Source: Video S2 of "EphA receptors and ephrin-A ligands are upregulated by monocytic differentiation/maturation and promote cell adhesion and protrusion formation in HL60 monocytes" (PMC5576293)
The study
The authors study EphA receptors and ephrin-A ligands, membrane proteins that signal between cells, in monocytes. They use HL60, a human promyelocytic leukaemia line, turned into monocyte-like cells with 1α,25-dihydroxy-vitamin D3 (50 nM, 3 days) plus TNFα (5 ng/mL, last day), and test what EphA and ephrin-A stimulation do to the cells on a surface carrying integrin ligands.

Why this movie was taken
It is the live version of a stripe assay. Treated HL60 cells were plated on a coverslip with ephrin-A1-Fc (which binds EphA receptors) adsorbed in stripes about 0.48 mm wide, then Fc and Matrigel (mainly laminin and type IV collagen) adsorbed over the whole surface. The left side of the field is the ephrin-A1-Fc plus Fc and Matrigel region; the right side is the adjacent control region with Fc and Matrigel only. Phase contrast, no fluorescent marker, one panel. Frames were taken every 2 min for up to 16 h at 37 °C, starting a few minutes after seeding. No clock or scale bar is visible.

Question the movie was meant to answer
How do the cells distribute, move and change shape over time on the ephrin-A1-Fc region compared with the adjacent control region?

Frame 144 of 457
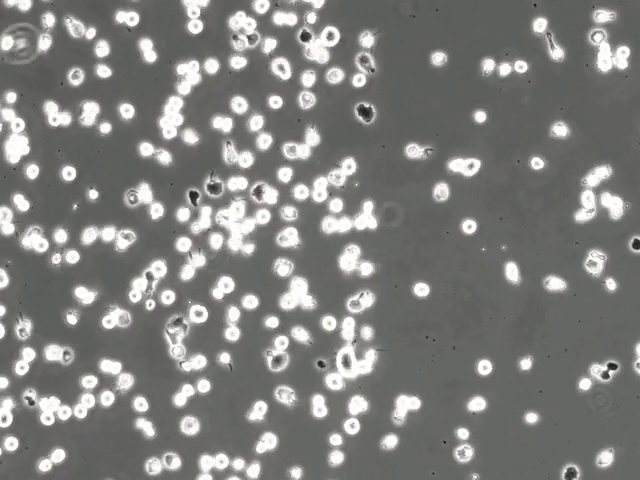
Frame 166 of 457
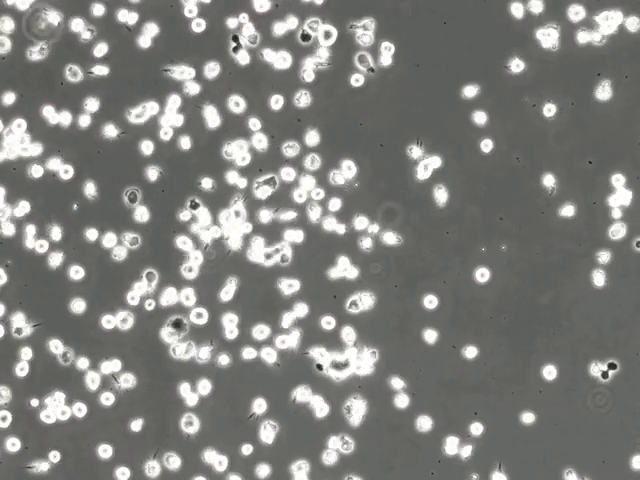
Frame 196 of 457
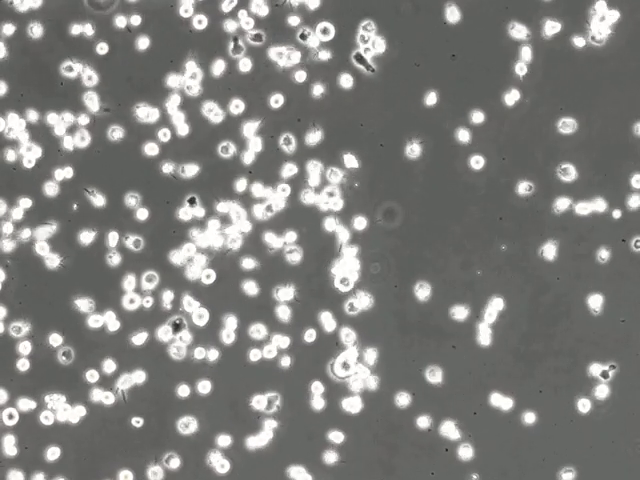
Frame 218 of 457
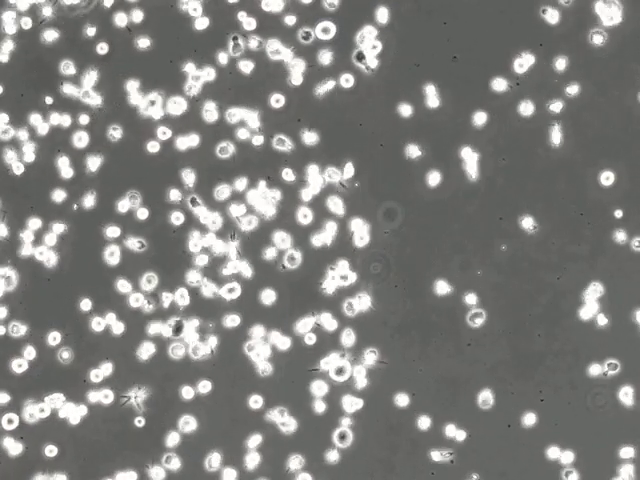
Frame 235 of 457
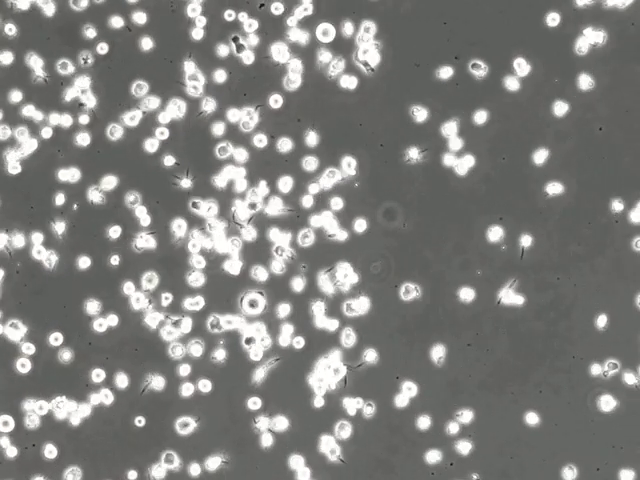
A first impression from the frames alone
Compact control cells flatten within minutes of touching the ephrin-A1 border. Seen: several cells that crawl while compact on Matrigel turn thin and dark at the border (about frames 132, 142, 312 and 314). One of them has no neighbour touching it. Each cell acts as its own before/after control, which weakens seeding density and crowding as explanations. Inference: a local EphA signal quickly strengthens integrin adhesion or triggers spreading. The onset within one or two frames suggests signalling rather than new protein synthesis. The number of events is small.

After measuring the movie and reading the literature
A few roaming monocytes flatten at ephrin edge
At least three compact, wandering monocyte-like cells turned flat within one 2-minute frame of reaching the ephrin-coated area, but most tracked arrivals did not, and the authors already describe this stopping and temporary spreading in their text.

What the claim most needs, an Fc-only edge filmed live and a block of EphA or integrins, does not exist in this paper, so the cause stays untested. What is seen is solid but small.

The edge of the ephrin-A1-Fc area lies at about x=376 px. Of the reader's four events, three are single cells that turn from bright and compact to dark and flat within one frame: frame 132 (dark about 12 min), frame 142 (alone, partly re-rounded by 146-148) and frame 312 (about 70 min). The fourth, frame 314, is a clump.

I then compared the border with virtual lines inside the control region. Flattening followed 2 of 24 tracked border arrivals and 1 of 213 virtual crossings (p=0.028); among isolated arrivals, 2 of 13 and 1 of 177 (p=0.013). The two positives are the same cells under every rule, and the tracker missed the frame 312 cell. Stopping is better supported: 11 of 21 border arrivals moved less than 10 px over the next five frames, against 36 of 165 at virtual lines (p=0.006). Only 1 of the 11 stoppers turned dark. So 'control cells flatten on touching the border' holds for a few cells, not for most.

Video S1, with EphA2-Fc, repeats the stopping (15 of 30 against 55 of 342). It repeats the flattening cleanly in only one cell, at frame 104: four other automatic hits are a clump or mislinked, crowded cells, and an earlier larger count was wrong for the same reason.

EphA2-Fc engages ephrin-A on the cell, so arrest is not peculiar to EphA signalling. Fast onset argues against new protein synthesis but not against plain tethering. The paper argues against tethering because naive HL60 cells scarcely adhere, and shows stronger adhesion structures on both surfaces. Passive drift is weak here and does not explain darkening.

This is not new. The Results say that cells crossing from control to test region 'abruptly stopped, temporarily spread, and remained', citing both videos, and the Discussion draws the same inference about Eph/ephrin and integrins. Immobilised ephrin-A1 is known to strengthen PC3 adhesion to collagen within 60 s. What remains is a modest count suggesting that visible flattening is less common than the paper's 'most cells', which a better tracker and more fields would have to confirm.

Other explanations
1. Passive receptor-ligand tethering flattens a loosely attached cell. For: onset within one frame; both chimeras arrest cells. Against: naive HL60 cells scarcely adhere although the paper says they express some Eph/ephrin, but they also differ in integrins and differentiation. About 0.35, possibly together with signalling.

2. Spontaneous spreading noticed at the border. For: dark cells occur in the control region too (Fig. 9a), and 1 of 213 virtual crossings shows it. Against: p of about 0.01-0.03 on two positive cells, so chance is unlikely but not excluded. About 0.1.

3. Crowding or contact. For: the 314 event, and S1 frame 126, are clumps. Against: the frame 142 cell is alone; 2 of 13 isolated arrivals flatten. About 0.05 for single cells.

4. Passive drift. Mean control drift here is up to about 0.8 px per frame against a median step of about 4, pair correlation below 0.07; S1 drifts left at 1-1.5 px per frame. May feed arrivals; does not explain darkening.

5. Focus or display artefact: neighbours in the same frame stay bright. Rejected.

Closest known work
Nearest: PMC5576293 (source; text passages, Methods and Figs 8-10 opened). Same cells, border and event, in words. It gives no counts or timing; what is left is only my small count.

PMC9775184 (opened in part): stripe assay of liver macrophages on ephrin-A1-Fc, EphA2-Fc and others with ICAM-1, in cells fixed after about 16 h. Same kind of adhesion preference; no live border crossing in the passages read.

PMC4314628 (opened in part): in PC3 cells, immobilised but not soluble ephrin-A1 strengthens integrin adhesion to collagen I within 60 s. Similar speed; different cell and readout (force), and absent in other prostate lines tested.

The authors' U937 and J774.1 papers (their refs 20, 21) were not opened; the source reports that they show ephrin-A1-Fc promoting adhesion, spreading or elongation.

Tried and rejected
- A dark-blob detector tuned on the main movie gave 1,723 tracks in S1, whose background is darker; discarded for background-relative thresholds.
- My first S1 count, 5 of 25 (7 of 25 looser) flattening, overstated the case: several hits were dark cells already at the border. In the same run, 5 of 35 S1 crossings in the outward direction also scored dark, which shows this linking error. After filtering and viewing, 1 clean cell remains.
- Main-movie outward crossings gave 0 of 17 dark. With 17 leaving and 18 entering, net trapping cannot be claimed from these links.
- Passive drift tested and not sufficient.

